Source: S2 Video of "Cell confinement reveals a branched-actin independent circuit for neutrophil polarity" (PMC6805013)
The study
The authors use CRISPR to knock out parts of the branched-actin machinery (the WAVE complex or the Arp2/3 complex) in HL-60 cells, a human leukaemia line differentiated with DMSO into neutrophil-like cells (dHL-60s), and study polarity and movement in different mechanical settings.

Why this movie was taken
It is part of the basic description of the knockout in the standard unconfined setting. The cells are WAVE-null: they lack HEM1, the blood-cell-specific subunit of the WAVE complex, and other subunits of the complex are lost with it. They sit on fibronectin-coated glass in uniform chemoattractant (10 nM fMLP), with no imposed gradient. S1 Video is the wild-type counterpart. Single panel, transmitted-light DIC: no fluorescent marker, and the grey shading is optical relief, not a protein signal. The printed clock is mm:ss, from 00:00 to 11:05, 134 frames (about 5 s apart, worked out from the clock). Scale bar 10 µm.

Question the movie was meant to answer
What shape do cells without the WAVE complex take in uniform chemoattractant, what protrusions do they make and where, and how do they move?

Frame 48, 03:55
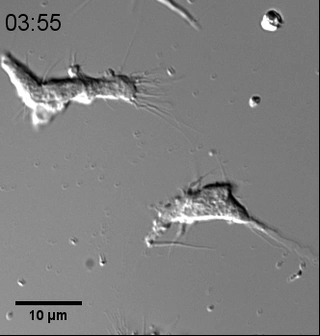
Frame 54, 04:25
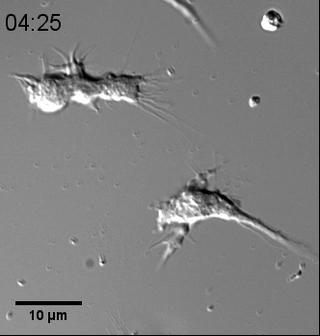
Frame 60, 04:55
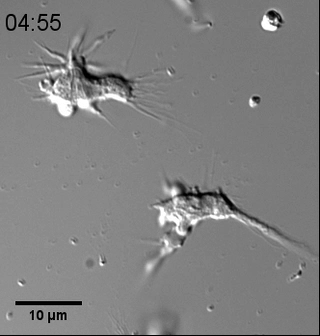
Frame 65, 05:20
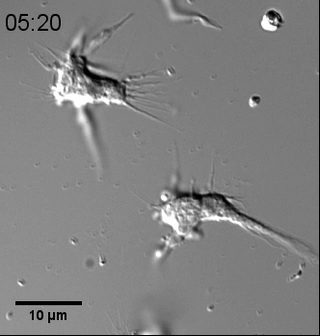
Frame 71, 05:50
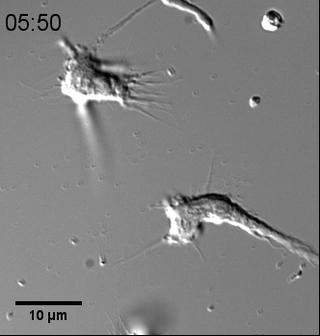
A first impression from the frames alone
Both cells make their largest body shift back over their own retraction fibres. Seen: each cell first withdraws an end and leaves long strands on fibronectin. Each later re-advances over the same strands. The lower cell's tail thickens back from about 03:10, and its body then moves roughly 10 µm that way (05:20-08:00). The upper cell's old rear edge creeps forward through its own strand fan from about 05:20 and extends as a taper, well past its earlier edge by 08:35. Established: WAVE-driven lamellipodia normally advance the front, and retraction fibres keep adhesions and membrane continuity. Inference: without WAVE, cytoplasm may re-enter strands that are already anchored, giving a lamellipodium-independent advance and a short-term memory of path. Free fingers, by contrast, rarely carry the body. The notes treat the lower cell's reversal alone; the shared pattern in both cells is the new point. With two cells, chance is possible.

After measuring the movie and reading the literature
Cells refill tethers they left behind
Two crawling white-blood-cell-like cells lacking the protein complex for making broad fronts each pulled back an end, left thin strands attached to the glass, and minutes later moved back over those strands (2 of 2 cells); this was the largest shift in only 1 of the 2, and whether the strands steer the cells is untested.

What is missing comes first. No strand was cut, no actin or adhesion was imaged, and the one statistical test of steering went against it and also failed on an obvious event. So cause is untested.

What is seen: in 2 of 2 WAVE-null cells an end withdraws, leaves attached strands, and is later re-entered. It is the largest body shift in 1 of 2.

The lower cell's tail thins from 2.3 µm to undetectable by frame 31, returns at 1.4 µm at frame 55 and reaches 3.9 µm at frame 97. The body then travels about 11 µm that way between 05:20 and 08:00, its largest move. It leaves a new fan at the end it vacates and later creeps about 4 µm back over it.

The upper cell's old rear recovers 7.6 µm through its fan (frames 61-101) and ends as a taper. It stops short of its frame 21 edge, falls back by frame 127, and its earlier opposite shift was larger (12.2 against 9.6 µm, both affected by the border). Drift is below 1 px.

The account I favour, at about even odds, is redistribution: other arms collapse and contents move into the anchored end. In the upper cell the far end recoils first; in the lower cell the west empties as the east fills. Against it, the lower tail front advances about 5 µm before the far edge moves 1 µm, so active protrusion there remains open.

Steering by strands is unresolved. Angular correlations are negative. Pixel-wise, advance is commoner near strands at 30 s but not at 2 min; two late windows top the null for visited ground, uncorrected. With 41-76% of the rim already visited, chance re-entry is likely. The authors' persistence plot shows no difference between genotypes.

In S4 one WAVE-null cell appears to re-extend over its fan, but merging strands may explain much. S3 shows none. Wild-type cells in S1 leave or drop strands, without a matched measurement.

The passages and figures read in the source paper do not report this. Respreading along retraction fibres after mitosis is the nearest precedent; retracing of footprints and WAVE-less movement by an anchored process are also published. What is left is a two-cell case in WAVE-null neutrophil-like cells: a modest hypothesis for strand-cutting experiments.

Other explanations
1) Strands steer (path memory), about 15%. The angular tests came out against it: strand coverage r=-0.16 (upper) and -0.05 (lower) at 30 s, -0.24 and -0.14 at 60 s, -0.21 and -0.19 at 2 min, frames 39-128. Pixel-wise results are mixed: at 30 s advance is commoner near strands (0.165 v 0.102 upper; 0.181 v 0.082 lower), at 2 min it is not (0.221 v 0.230; 0.170 v 0.180); the 30 s excess may reflect strand bases joining the mask. Visited ground: upper r=0.19 at 2 min (null maximum 0.20), lower -0.06; in late windows it ranks at the top, lower frames 107-128 at 30 s (r=0.25, rank 0) and upper frames 97-127 at 60 s (r=0.30, rank 0), chosen among many windows and uncorrected. The test also fails on the obvious lower reversal (r=-0.14), since the tail already lies in the body mask, so it counts neither for nor against.
2) Base rate, about 25%: 41-76% of the surrounding rim is already visited ground, so a slow cell re-enters it by geometry. S1 Fig B persistence is equal in wild type and WAVE-null (p=0.7), giving no support to a mutant-specific reversal bias.
3) Active protrusion in the tail or strand bases (residual Arp2/3 or formins), about 10% as sole cause; untestable in DIC.
4) Drift or duplicated frames: excluded. Border cropping biases the centroids, not the re-entry.

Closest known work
NEAREST: PMC7614879 (opened at passages): daughter cells respread along retraction fibres, a physical memory of the former footprint. Same: re-entry over own fibres. Differs: after mitosis. Left as new: the same in interphase, WAVE-null neutrophil-like cells, 2 cells in one movie.
PMC8257581 (opened at passages): MDCK cells reverse and retrace visited ground through deposited footprints. Same: going back over own path. Differs: epithelial cells on patterned lines, hours, footprint rather than attached strands.
PMC7407199 (opened at passages): Nckap1-null fibroblasts move by a thin anchored pseudopod pulling the body. Same: WAVE-less movement along an anchored process. Differs: not re-entry of a retracted tail.
PMC10431708 (search abstract only): fibroblast membranous tracks guide cancer cells; tracks of other cells.
PMC9511706 (search abstract only): lamellipodia-like structures without WAVE complex; none visible here.

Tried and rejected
Drift or repeats: rejected. 'Both cells make their largest shift back': 1 of 2. 'Well past its earlier edge': rejected against frame 21 and before. Angular strand test with rotation null: against steering, but fails its positive control. First tail-width cut gave about 5-7 µm throughout, insensitive to visible thinning, replaced in a check. Threshold fronts for the upper y=90 line and upper west fan were broken by internal texture. Upper west re-entry dropped: bent finger. 'Free fingers rarely carry the body' was not measured. No like-for-like wild-type measurement was made.

